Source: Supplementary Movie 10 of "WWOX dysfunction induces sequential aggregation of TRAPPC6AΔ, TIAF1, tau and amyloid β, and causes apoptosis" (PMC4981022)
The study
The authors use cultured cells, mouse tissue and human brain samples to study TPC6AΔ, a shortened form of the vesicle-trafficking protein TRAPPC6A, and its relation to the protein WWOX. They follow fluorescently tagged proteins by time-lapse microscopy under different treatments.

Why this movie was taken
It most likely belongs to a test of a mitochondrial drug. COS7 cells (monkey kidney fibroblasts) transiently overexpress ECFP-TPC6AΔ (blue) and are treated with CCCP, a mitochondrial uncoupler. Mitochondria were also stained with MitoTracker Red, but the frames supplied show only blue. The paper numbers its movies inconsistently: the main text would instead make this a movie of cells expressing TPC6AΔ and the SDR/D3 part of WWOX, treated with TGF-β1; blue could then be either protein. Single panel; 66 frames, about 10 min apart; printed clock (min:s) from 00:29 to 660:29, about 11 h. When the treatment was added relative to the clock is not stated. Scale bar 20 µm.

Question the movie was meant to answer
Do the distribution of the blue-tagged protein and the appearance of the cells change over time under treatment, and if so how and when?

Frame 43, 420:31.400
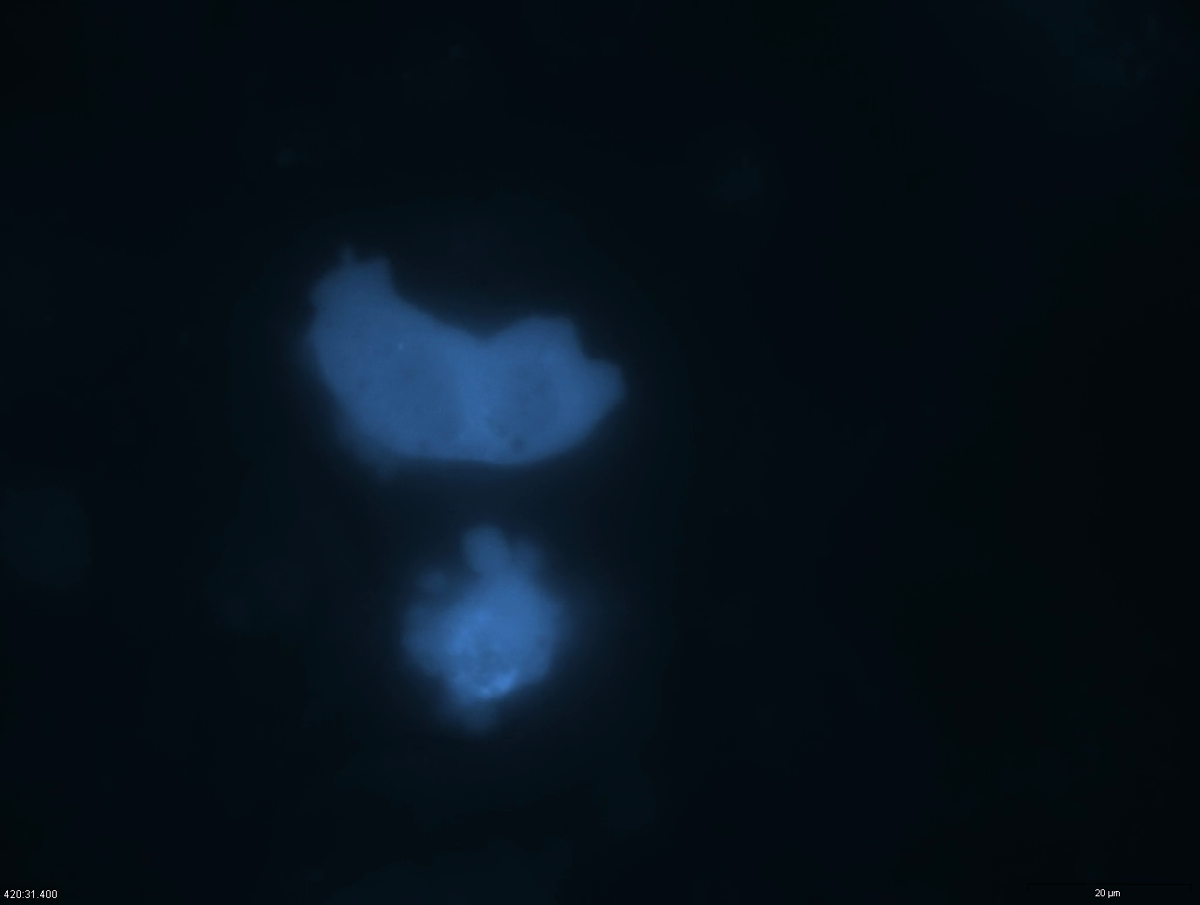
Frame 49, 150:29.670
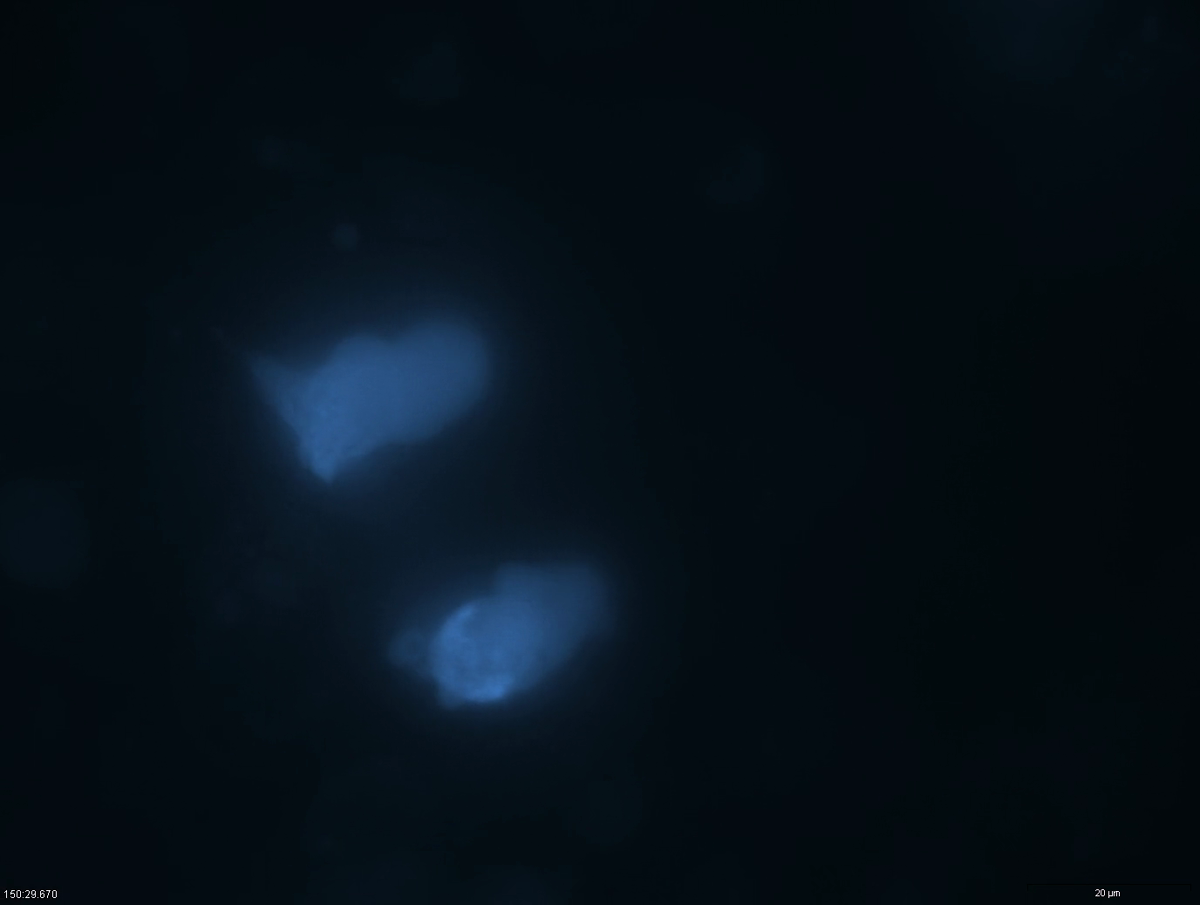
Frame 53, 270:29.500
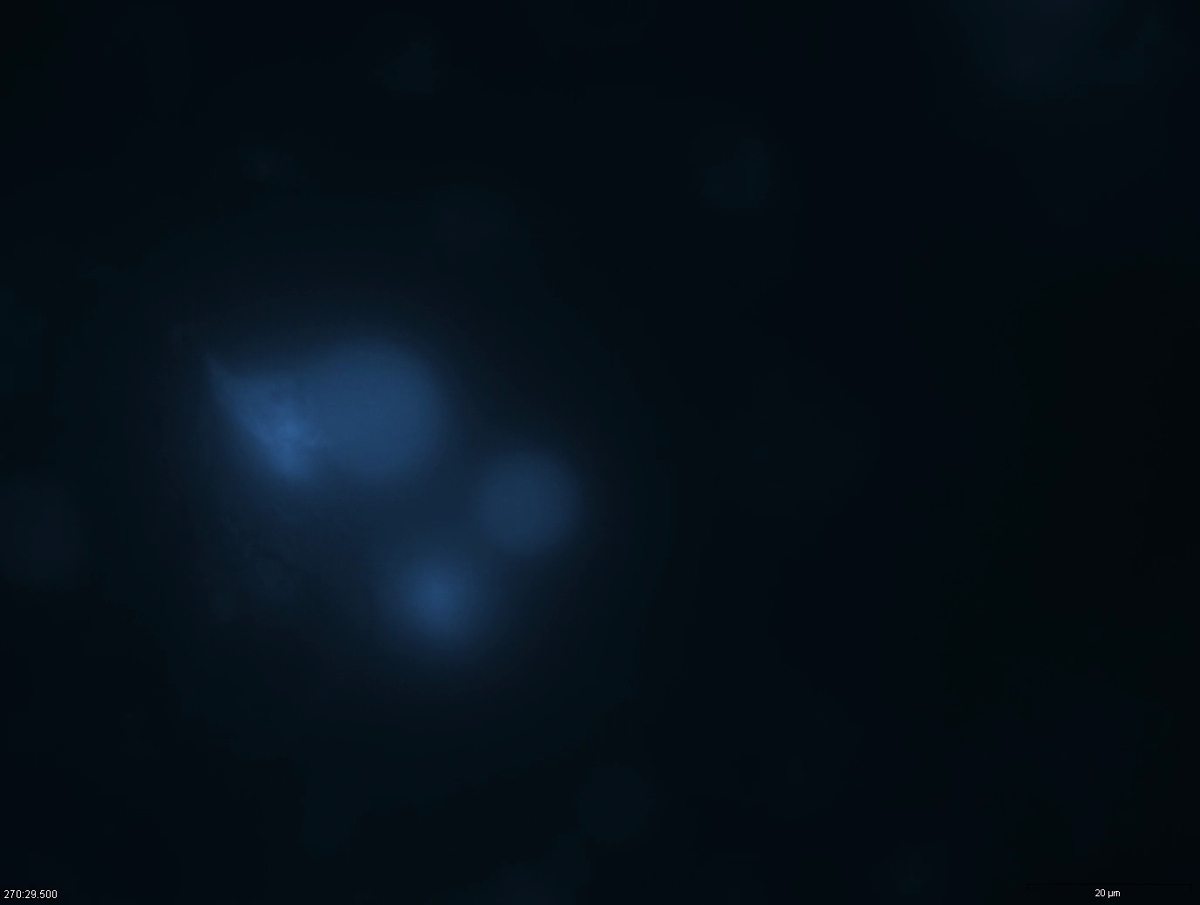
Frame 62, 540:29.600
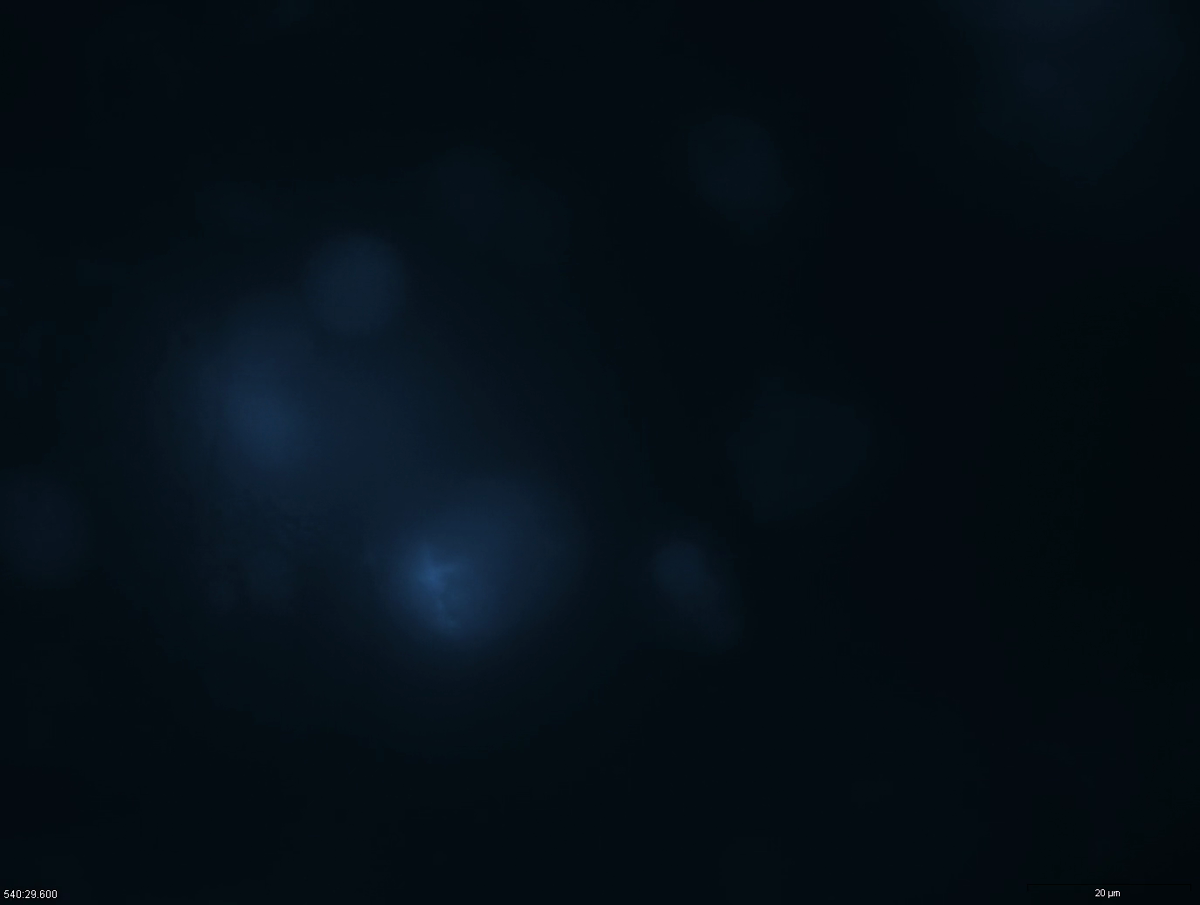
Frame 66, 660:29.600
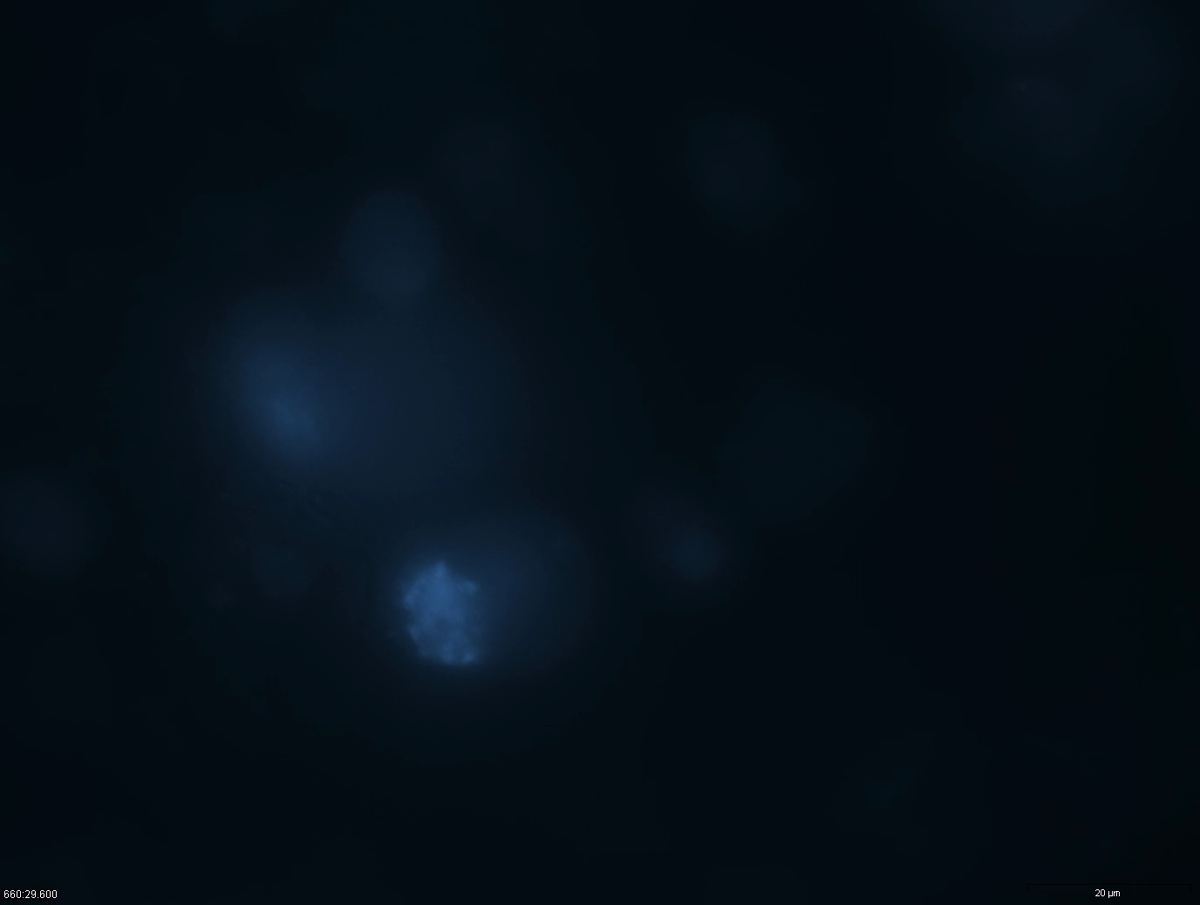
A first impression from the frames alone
A granular fraction of the tagged protein stays in the dying cell after most of the soluble signal has gone. Seen: the lower body is smooth or mottled at frame 51. From about frame 55 it is clearly granular, and at frames 64-66 it is a sharp, knobbly clump beside a faded lobe. The earlier comparison with the MitoTracker overlay found that the protein avoids mitochondria early but partly shares their pattern here. Established: the shortened TRAPPC6A form has been reported to aggregate and to be linked to mitochondria in apoptosis. Inference: an immobile pool exists and resists leakage. Binding to damaged mitochondria, true aggregation, or simple trapping among crowded organelles could each produce it. Loss of soluble protein may also unmask a small bound pool that was present all along, so the reversal need not be a relocation.

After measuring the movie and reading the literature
Grainy protein remnant left in a dead cell
In one dying cell the smooth glow of a tagged protein roughly halves and a grainy clump stays visible for hours; the graininess was already that strong before the loss, so the clump is more likely uncovered than newly formed, though no control shows whether this protein is special.

No free-ECFP control, permeability dye or FRAP exists for this cell, so whether the remnant is specific to this protein, bound, or revealed by lysis is untested. What follows rests on one measured cell.

The lower cell does end as a granular blue clump beside a faded lobe, sharp at frames 55-57 and 63-66. The texture is well above noise and repeats between adjacent frames.

It is not new at frame 55. Absolute granule contrast is 2.2 grey levels at frame 30, 2.6 at 43, 3.3 at 51, 2.6 at 55 and 2.9 at 66, while the smooth level falls from about 160 to about 90, with a step between frames 52 and 53. Mottling is visible at 50-52. The likeliest account (0.6) is that soluble protein drains and a slower-leaving pool becomes visible. Three measurements limit this: the granule pattern matches poorly across the step (0.25), the brightest granules dim (16.5 at frame 50 to 9.0 at 55), and the body shrinks to under half its area. The pool may have been remodelled. Blur at 53-54 and 58-62 is local to this cell, so its return at 63 is probably refocusing.

Mitochondrial binding is weakly supported. The clump lies in the MitoTracker region, but the fine-scale match falls to about 0.1-0.3, against a null of 0.09-0.16, at the bleed factor measured in a mitochondria-poor lobe. The suggested switch from avoiding to sharing cannot be tested here.

A granular remnant was seen in three cell bodies: this one, the upper body here (by eye), and one cell in the TGF-β field, which dropped from 3841k to 2557k in one frame and kept a mottled remnant to the end. That cell's second channel has the same texture (r 0.42-0.55, null 0.07-0.10). This fits a shared organelle ghost, though the two proteins reportedly bind and bleed-through was not excluded.

The paper reads this lower cell as aggregation and marks a bright crescent in Fig. 6a; its panels seem to stop near frame 47, and I found no mention of the late remnant. Nearest known result opened: organelles stay in pyroptotic corpses after soluble proteins leave (PMC10611922). Only the protein and setting differ.

The printed clock resets at frame 44 and the interval becomes 30 min, so the record is at least 18 h, and Fig. 6a's hour labels should be checked against it.

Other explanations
(1) TPC6AΔ aggregates (authors' reading), about 0.2 as main cause. For: bright lower crescent marked in Fig. 6a; Fig. 5a reports few aggregates with EYFP alone. The poor match across the step leaves room for new assembly. Against: contrast does not rise after frame 50. Untested: insolubility, FRAP.
(2) Specific binding to depolarised mitochondria, about 0.1. For: same region as MitoTracker; weak positive r at some bleed factors. Against: r falls to near null at the measured factor. MitoTracker may relocate after CCCP.
(3) Compaction or focus alone, about 0.07. For: body mask shrinks and blur accounts for frames 58-62. Against: the smooth level halves in sharp frames too, whereas compaction should raise it.
(4) Autofluorescence, about 0.03. Against: one unlabelled neighbour region reads 6-16 against 80-90 in the clump; only one region was measured.

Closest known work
Nearest in principle: PMC10611922 (opened, passages): in pyroptosis soluble proteins escape but organelles stay in the corpse. Left as new: only that a tagged TPC6AΔ cell under CCCP shows a similar picture; different death trigger and cell.
PMC4981022 (source, opened): same cell, aggregation claimed before death; does not separate retained from soluble protein.
PMC4414138 (opened, passages): insoluble TPC6A aggregates in human hippocampus, TPC6A in mitochondria of degenerating neurons; no aggregation with EYFP alone; no lysis seen live.
PMC3407092 (not opened; search opening only): digitonin-treated cells keep organelle-held cytochrome c or Smac.
PMC4650446 (not opened; search opening only): aggregation-cascade model.

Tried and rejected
Subtracting main-movie red from the overlay left bleed-through and inflated r (about 0.38-0.45); replaced by a scan of factors. The ring-based factor swings from -0.78 to 2.24 before frame 50, so early co-localisation, and the first reader's avoid-then-share reversal, could not be tested. The lobe fit at frame 52 was poor (r 0.32) and at frame 51 mixed with the body, so neither was used. Whole-field defocus as the cause of blur rejected. s7 (S35G) as an aggregation-poor control: uninformative, no signal loss. Tracking granules across the loss failed (0.25 for 52/55). Checks failed because those movies were not yet open.

